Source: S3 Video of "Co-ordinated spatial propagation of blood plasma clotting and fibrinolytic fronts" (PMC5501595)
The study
The authors film fibrin in a thin, unstirred layer of recalcified human plasma in a cuvette at different doses and types of plasminogen activator, and compare this with a computer model. Clotting is triggered by a surface carrying immobilized tissue factor (TF).

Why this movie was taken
It tests a simple in vitro version of the assay, to be compared with plasma from a treated patient, platelet-rich plasma and clotting triggered by fibroblasts. The sample is platelet-free plasma (no cells) pooled from healthy volunteers, with tissue plasminogen activator (TPA, a clot-dissolving drug) added; the matching figure gives 14 nmol/L. The grey rectangle at the top is the insert carrying TF. The image is 625 nm light scattering on a CCD camera: fibrin clot is white, liquid plasma black or dark grey; brightness is treated as relative fibrin concentration. One panel; 30 min recorded, played at 150 times real speed, about 15 s per frame (from 121 frames). No scale bar or clock.

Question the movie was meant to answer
Where and when does fibrin signal appear relative to the TF insert, and how does it change over time in plasma containing TPA?

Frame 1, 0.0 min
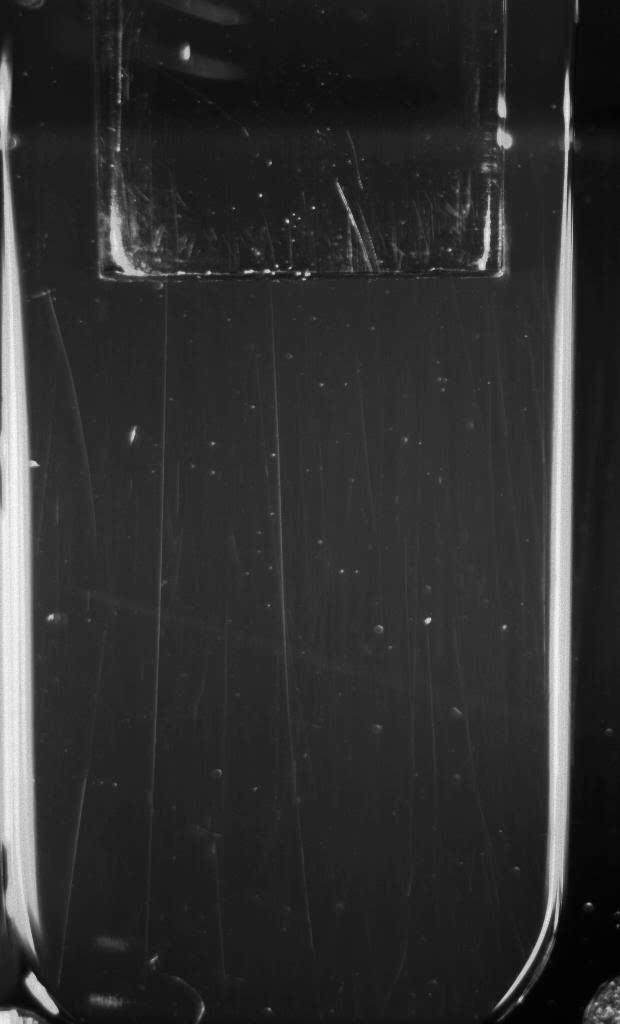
The system is human plasma without cells, so soluble proteins must both build and destroy the clot. Tissue factor is fixed to the insert and cannot diffuse. In known coagulation biochemistry it binds factor VIIa and activates factors X and IX, and the restored calcium lets these enzymes assemble on the lipid available. Thrombin then cleaves fibrinogen into fibrin monomers that polymerise into light-scattering fibres. Factor XIa and thrombin feedback can carry clotting beyond the surface, while antithrombin and other inhibitors restrain it.

The added TPA sets up the opposing process. It activates plasminogen poorly in solution but far better when both bind fibrin, so the clot should promote its own digestion by plasmin, against PAI-1 and antiplasmin. The experiment asks where and when fibrin forms, and whether lysis overtakes it.

At this moment the plasma is still liquid: it scatters weakly and evenly from the insert's lower edge to the far end of the cuvette, with no fibrin layer against the tissue factor. The bright edges and streaks on the insert and walls are probably plastic and scratches, so they do not count as clot. Any thrombin already made near the insert has not yet produced detectable fibrin.

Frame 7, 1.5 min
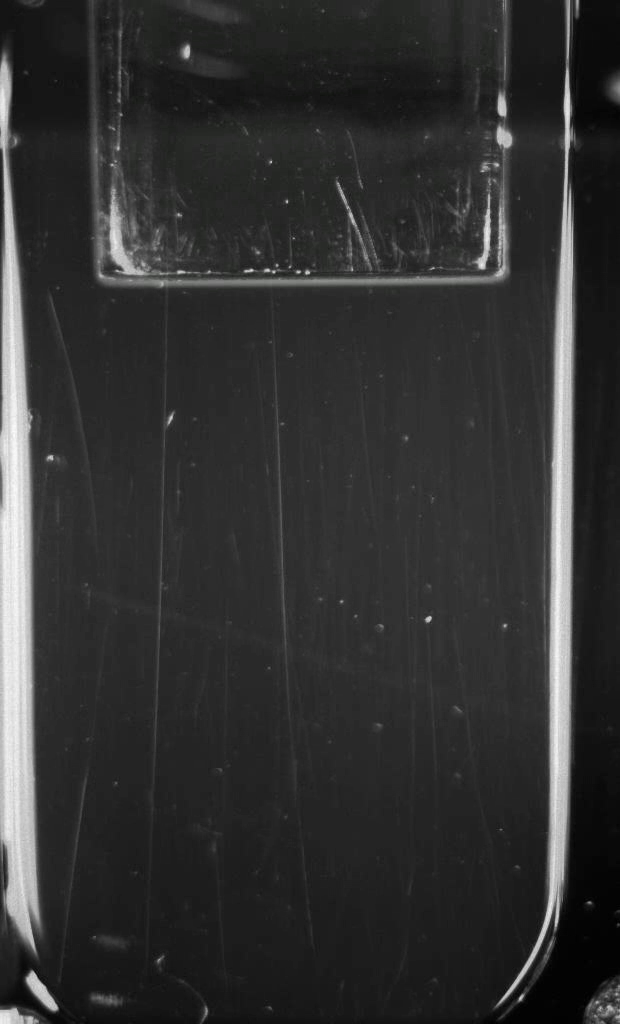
Clotting has started, and only at the tissue factor. A thin fibrin layer first shows along the insert's lower edge at about 0.5 min, then brightens and thickens steadily to 1.5 min, and it also lines the insert's sides. The plasma beyond keeps its weak, even scatter, and some specks in it still drift, as expected of liquid.

The half-minute delay probably reflects the time the immobilized tissue factor–VIIa complex needs to make factor Xa, and Xa the first thrombin, before enough fibrin polymerises to scatter light. The layer is already thicker than a molecular coating, so thrombin or Xa has probably diffused a short way off the surface, while antithrombin and tissue factor pathway inhibitor limit its reach. The farther plasma shows no detectable spontaneous clotting so far.

This new fibrin also offers TPA and plasminogen a shared binding surface, so plasmin may already be forming there. No lysis is visible: fibrin is gaining next to the insert.

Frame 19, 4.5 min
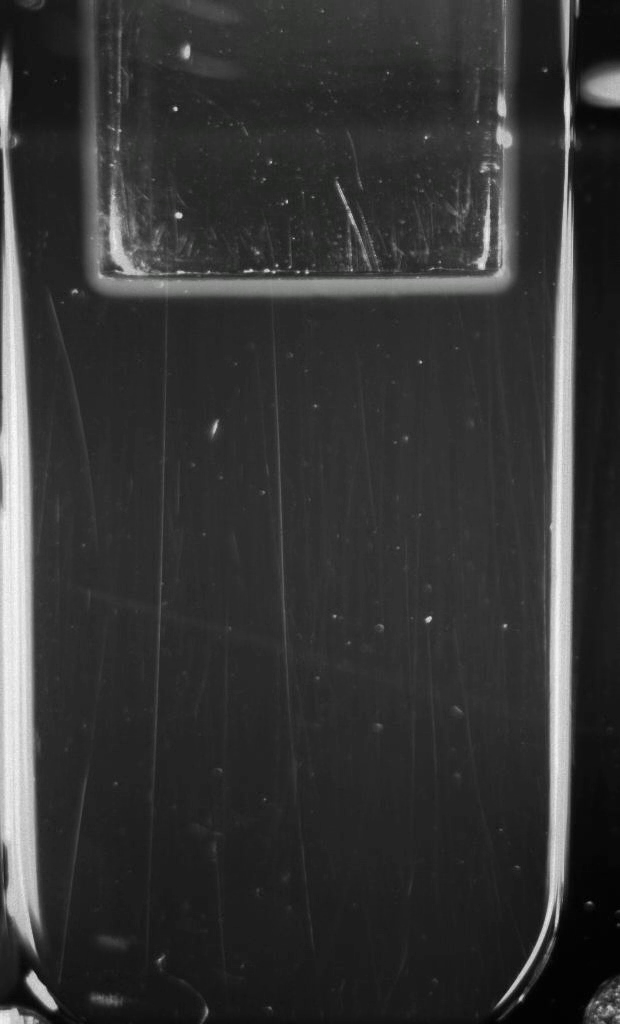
The clot is now growing outward into the plasma as a front. Between 1.5 and 4.5 min the fibrin layer nearly triples in thickness along the insert's lower edge, fastest at first, and it widens along the sides too. It follows the insert's outline and rounds its corners, as expected if thrombin or its activators spread by diffusion from the tissue factor surface. Fresh thrombin is probably made at or near the moving edge through factors IXa, VIIIa and XIa, since Xa and thrombin leaving the surface are quickly inhibited; the movie cannot yet separate this from diffusion of surface-made enzyme.

Beyond the front the plasma stays weakly scattering and specks still drift, so it remains liquid. No separate clot stands out clearly, although a few diffuse, very faint spots are appearing, one of them around a drifting needle-like particle.

The oldest fibrin, against the insert, is still gaining scatter. TPA and plasminogen may be binding it, but any plasmin there has not yet removed fibrin detectably, so formation is still ahead of lysis.

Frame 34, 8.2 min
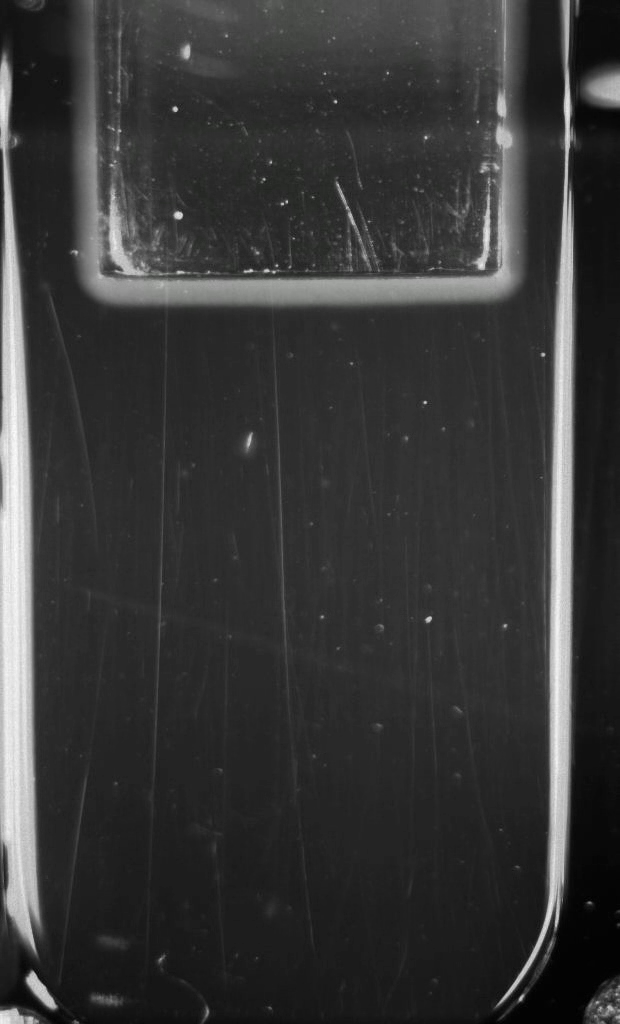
The clot is still propagating, and fibrin formation stays ahead of lysis. Between 4.5 and 8.2 min the fibrin layer thickens by nearly three-fifths along the insert's lower edge and also widens along its sides. The front advances evenly, but its speed has dropped by roughly a quarter to a third from the previous interval. Such slowing would fit thrombin, or the factors that generate it, diffusing away from the tissue factor while inhibitors remove them. It does not rule out renewed thrombin production through factor XIa, so the two remain unresolved.

The bulk plasma ahead is still liquid, since a needle-like particle drifts well below the insert. It now carries a soft halo, and a few similar faint spots far from the insert are growing. They may be tiny separate clots, which in this kind of assay can arise from traces of factors IXa and XIa with procoagulant microparticles, though only rarely in healthy donors' plasma (PMC3909194). Because the slow flow has not visibly skewed the front, diffusion and local reaction probably dominate near the surface.

The oldest fibrin still gains scatter slowly and no gap opens against the insert. Plasmin may already be nicking fibres, since early cuts need not reduce scatter, while PAI-1 and antiplasmin probably hold it back.

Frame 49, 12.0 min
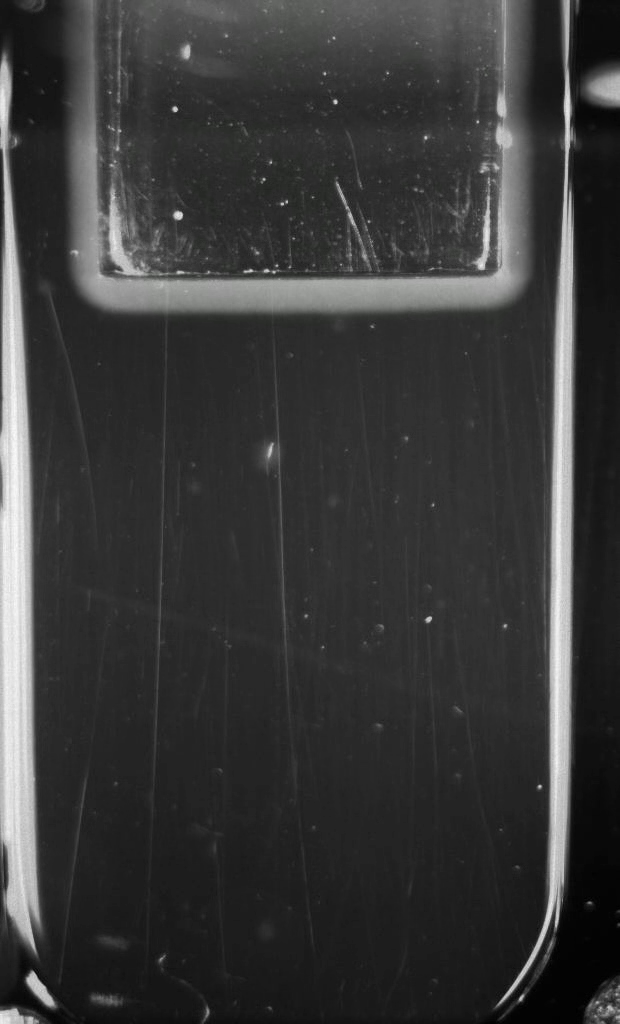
The clot is still growing outward, a little more slowly than before. Between 8.2 and 12.0 min the fibrin layer thickens by just over a quarter along the insert's lower edge, with a similar gain at the sides. The speed has fallen by about a fifth from the previous interval, a smaller drop than the one before, so the front may be settling toward a steadier pace. Early slowing fits enzymes leaving the tissue factor and being lost to antithrombin. A levelling speed would instead favour thrombin that renews itself at the front: in other plasma experiments thrombin propagates steadily and clots keep growing even behind 1 to 2 mm of fibrin (PMC12758956). Factor XIa feedback is one candidate.

The bulk plasma ahead is still liquid: a particle sinks a long way beside the cuvette wall. The faint halos far from the insert, including the one around the needle-like particle, continue to broaden, so a few small separate clots are probably forming there.

The oldest fibrin has stopped gaining scatter but shows no clear loss and stays attached to the insert, so plasmin has not yet visibly overtaken clotting. Besides PAI-1 and antiplasmin, thrombin-activated TAFI may be delaying lysis by trimming the fibrin lysines that bind plasminogen, though the movie cannot show this.

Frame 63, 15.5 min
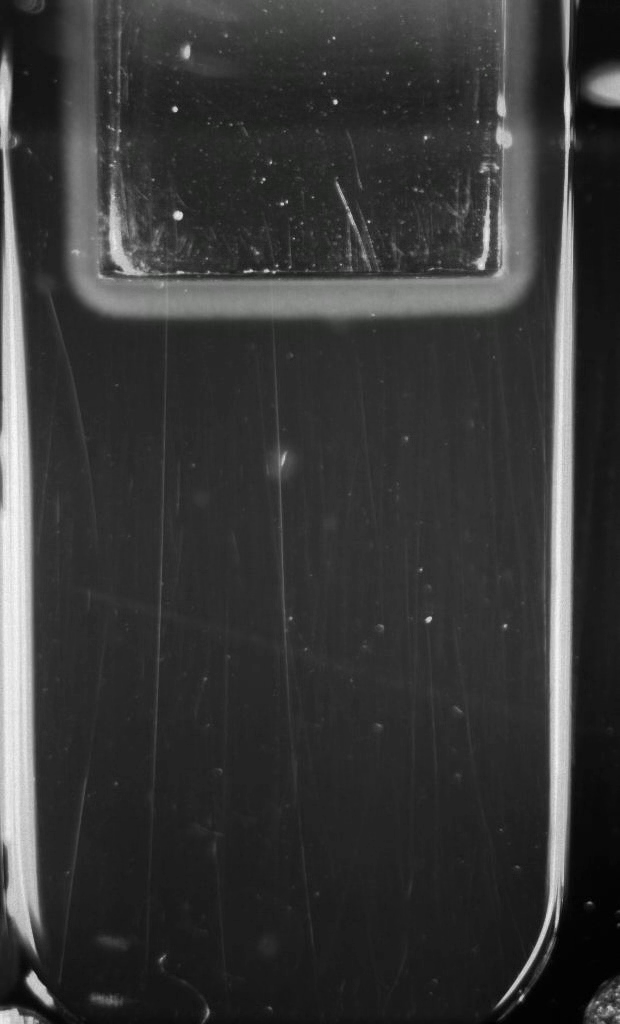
Lysis has become visible, and it begins at the insert: plasmin is now removing the oldest fibrin faster than clotting adds it. Fibrin against the tissue factor starts to lose scatter at about 12.5 to 13 min and has lost roughly a third of it by 15.5 min. Fibrin midway through the layer loses much less, and the outer third holds steady or still brightens. The same inner loss occurs along the insert's sides, while the liquid plasma and fixed marks on the plastic do not dim, so weaker illumination is an unlikely cause. The layer is still continuous and attached, so its inner network is thinning rather than detaching.

The front still advances by roughly a sixth of the layer's thickness, so thrombin is probably forming new fibrin at the edge while plasmin degrades fibrin behind it. The plasma beyond stays mostly liquid, but the faint separate halos keep growing, and the advancing clot is now meeting a small one beneath the insert.

The long delay before dimming fits a threshold: plasmin must probably build up on fibrin, outpace antiplasmin and cut many strands before scatter falls. Its cuts then expose new C-terminal lysines that bind more plasminogen, a known positive feedback that could speed the loss.

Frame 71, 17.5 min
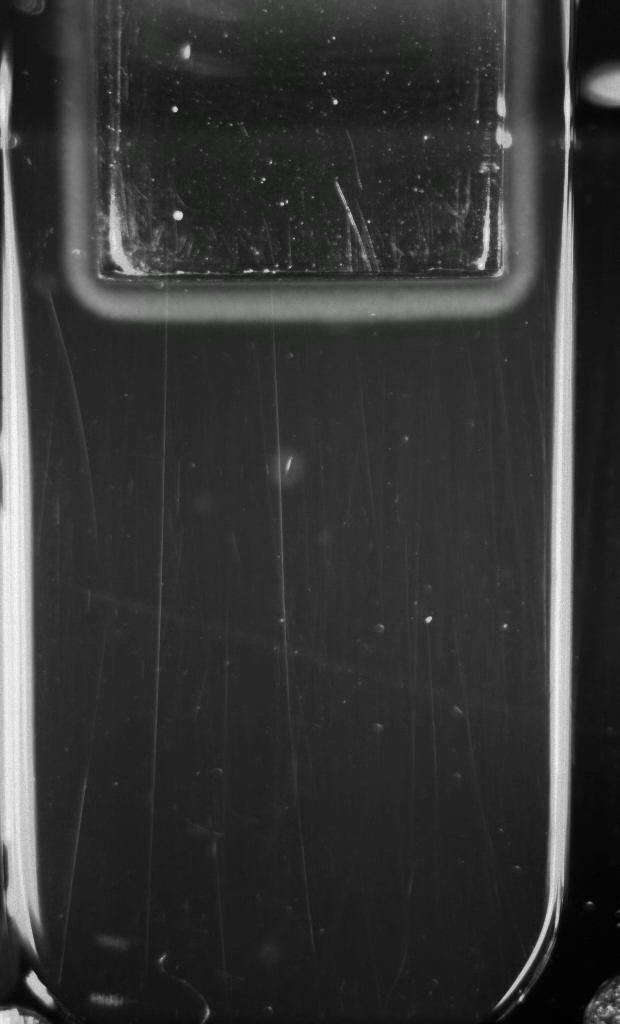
Plasmin is now sharply clearing the oldest fibrin, and lysis is moving outward from the tissue factor surface. Between 15.5 and 17.5 min the fibrin beneath the insert fades progressively in a strip along the insert's edge, until roughly the inner third of the layer is much darker than the fibrin outside it. The middle of the layer dims too, but the outer clot remains a continuous band.

The outer edge advances at about the pace of the previous interval, far less than the strip widens, so the clot has not simply pulled away. Platelet contraction is also excluded, because this plasma has no cells.

TPA was mixed throughout the plasma, so the order probably reflects fibrin age: fibrin beside the insert formed first and has had longest to gather TPA, plasminogen and plasmin cuts. Thrombin there was probably highest, which can make thinner fibres; studies disagree on whether such a network resists lysis from within (PMC13702216), and here age seems to outweigh any such effect. Clotting therefore continues at the front without obvious weakening, while lysis follows from behind.

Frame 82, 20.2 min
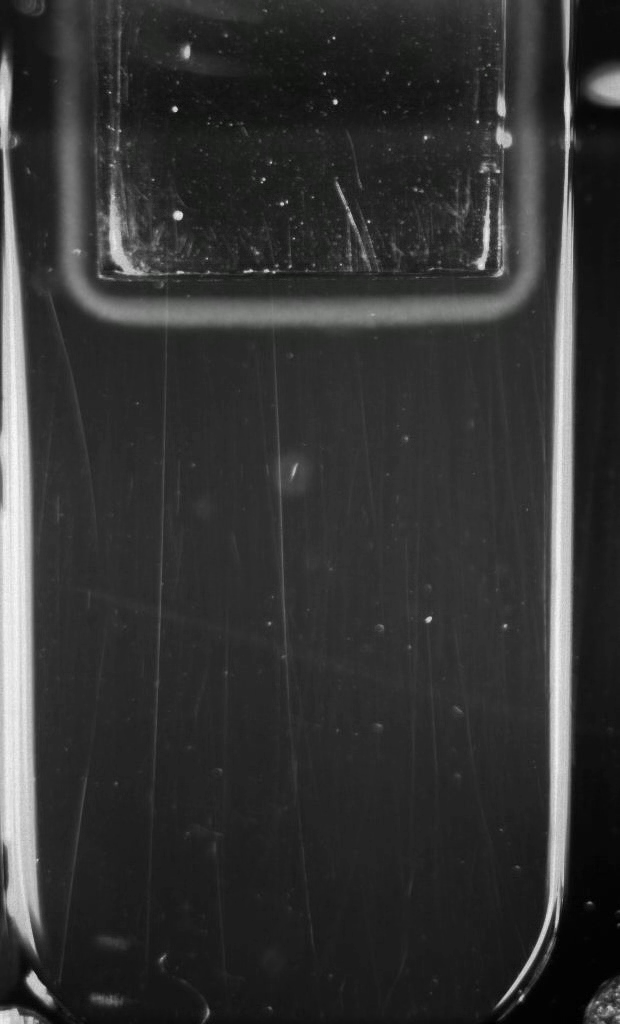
Lysis has now cleared the clot's inner zone: the strip beside the tissue factor has fallen to about the weak scatter of liquid plasma, leaving a fibrin band separated from the insert. Between 17.5 and 20.2 min the lysis boundary moves steadily outward. The band's outer edge also advances, but less, so the band narrows while keeping most of its scatter. It shifts outward on both sides of the insert as well as below it, so sinking or drift of a detached clot cannot explain the gap; new fibrin is probably still forming at the front.

Fibrin age could set this order. Plasmin and TPA released from digested fibrin may also bind the next fibres, sharpening the boundary; the movie cannot separate the two.

No fibrin visibly re-forms on the exposed tissue factor. Local fibrinogen has probably been consumed, and its replacement by diffusion is slow; inhibitors may also have shut down thrombin production, or plasmin may remove new fibrin at once.

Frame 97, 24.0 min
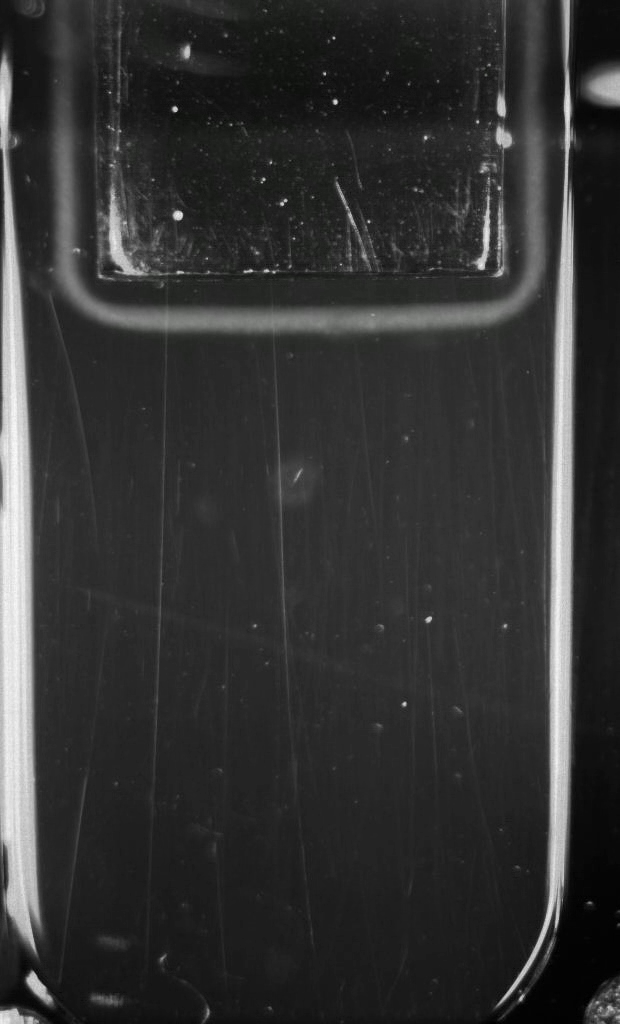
Clotting and lysis now run one behind the other, so the surviving fibrin behaves like a travelling band. Between 20.2 and 24.0 min the lysis boundary moves farther from the tissue factor, widening the cleared zone by roughly two-fifths, while the outer edge also advances, but less. The band thus narrows by about an eighth and dims only a little. This outward shift beneath the insert and on both sides supports turnover: thrombin probably still makes fibrin at the outer edge as plasmin removes older fibrin behind. The front has slowed only slightly, and its persistence so far from the surface makes some renewed thrombin production, perhaps through factor XIa, more plausible. The lysis boundary has slowed more, and is approaching the front's pace.

The cleared zone stays fibrin-free, so the exposed tissue factor has not detectably restarted clotting.

Well below the band, the plasma remains mostly liquid, with specks still drifting, while several small halos keep broadening. The needle-like particle at the centre of the largest one is sharp, so blur of the particle is an unlikely cause. The brightness around it has fallen as the halo widened, which fits a small separate clot growing at its rim and lysing from its oldest part.

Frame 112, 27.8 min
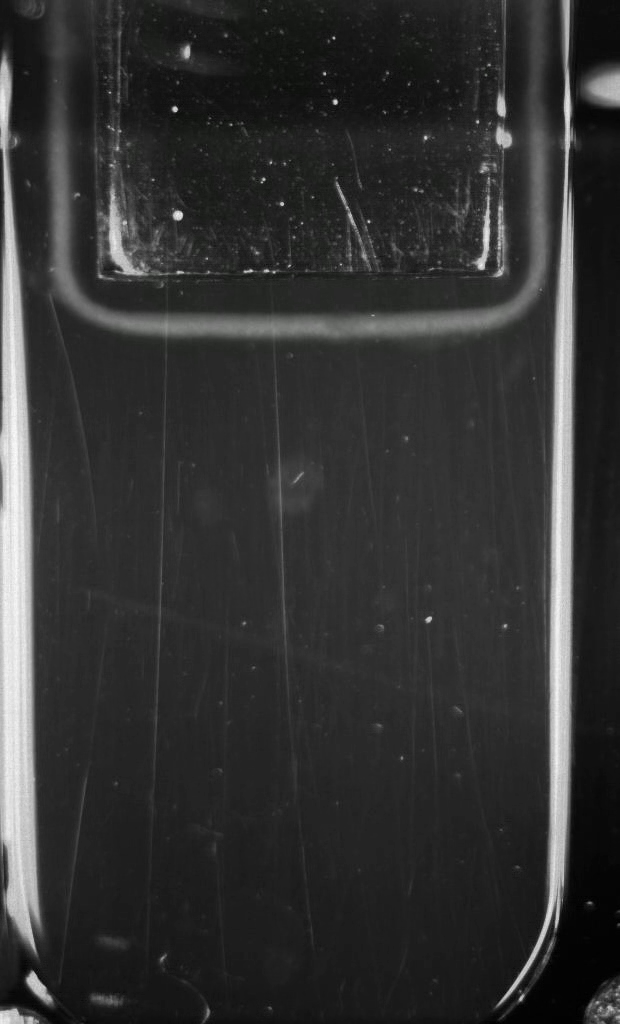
The travelling fibrin band persists: clotting at its outer edge still nearly keeps pace with plasmin behind it. Between 24.0 and 27.8 min the lysis boundary moves farther from the tissue factor, widening the cleared zone by roughly a quarter, while the outer edge advances somewhat less. The band narrows slightly but stays continuous and bright, beneath the insert and on both sides. Fibrin in it is therefore probably being replaced: the layers now being digested beneath the insert formed some 13 to 15 min earlier, nearly the same lifetime as layers lost since about 19 min. Such a fixed delay favours fibrin age as what times lysis, with the lysis boundary retracing the earlier clotting front. If so, lysis need not catch the front while the front keeps moving.

No fibrin returns beside the tissue factor, and a particle sinking below the band shows the bulk plasma there is still liquid.

The halo around the needle-like particle has widened into a broad disc with a brighter rim on part of its edge, and its centre has dimmed. That fits a small separate clot dissolving from its oldest part. A new elongated faint patch also appears between the band and the cuvette wall, possibly another small clot.

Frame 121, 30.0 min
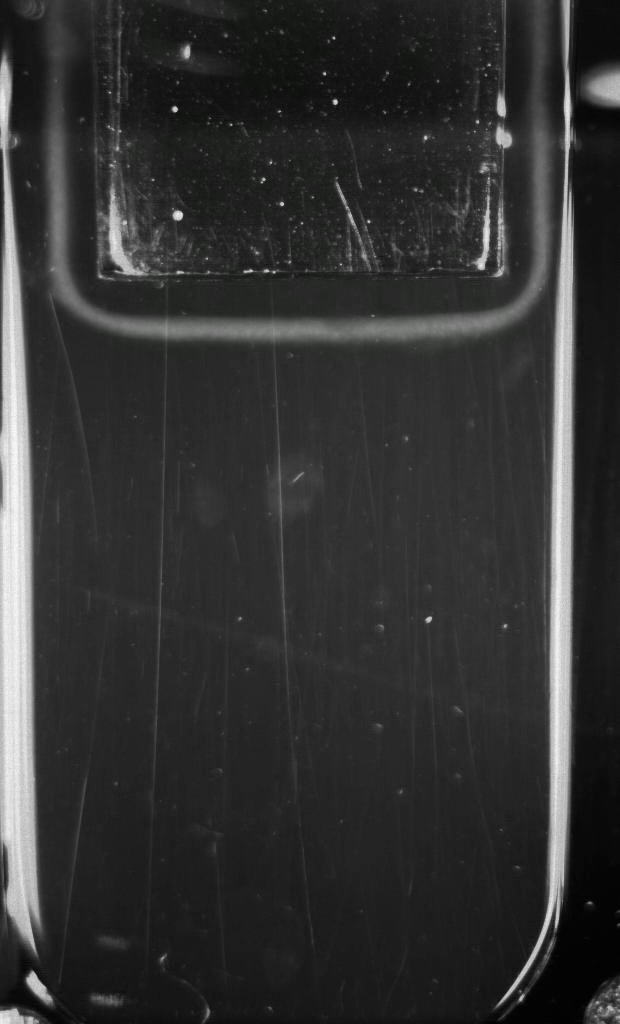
The system ends the recording with clotting and lysis still running one behind the other, at almost the same pace as in the previous interval. Between 27.8 and 30.0 min the fibrin band moves farther from the tissue factor. Its inner, lysing edge moves only a little faster than its outer edge, so the band narrows marginally but stays continuous and bright. Thrombin is therefore probably still adding fibrin at the front as plasmin digests it from behind, and the two are close to balance. Lysis has not caught the front by 30 min, so the clot's final fate is unknown.

The zone beside the tissue factor remains free of detectable fibrin, and small specks still drift in the plasma beyond, which is therefore mostly liquid. The faint distant halos are still broadening, and the largest now has a patchy rim around a dimmer interior, so they are probably small separate clots whose trigger is unknown.

Overall, fibrin appeared first at the tissue factor and spread outward, fast at first and then at a much steadier pace, and from about 13 min was removed in the same order. The TPA–plasmin system thus turned a thickening clot into a narrow moving band. The nearly constant delay between formation and loss favours fibrin age as the timer; enzyme passed on from digested fibrin could still contribute.

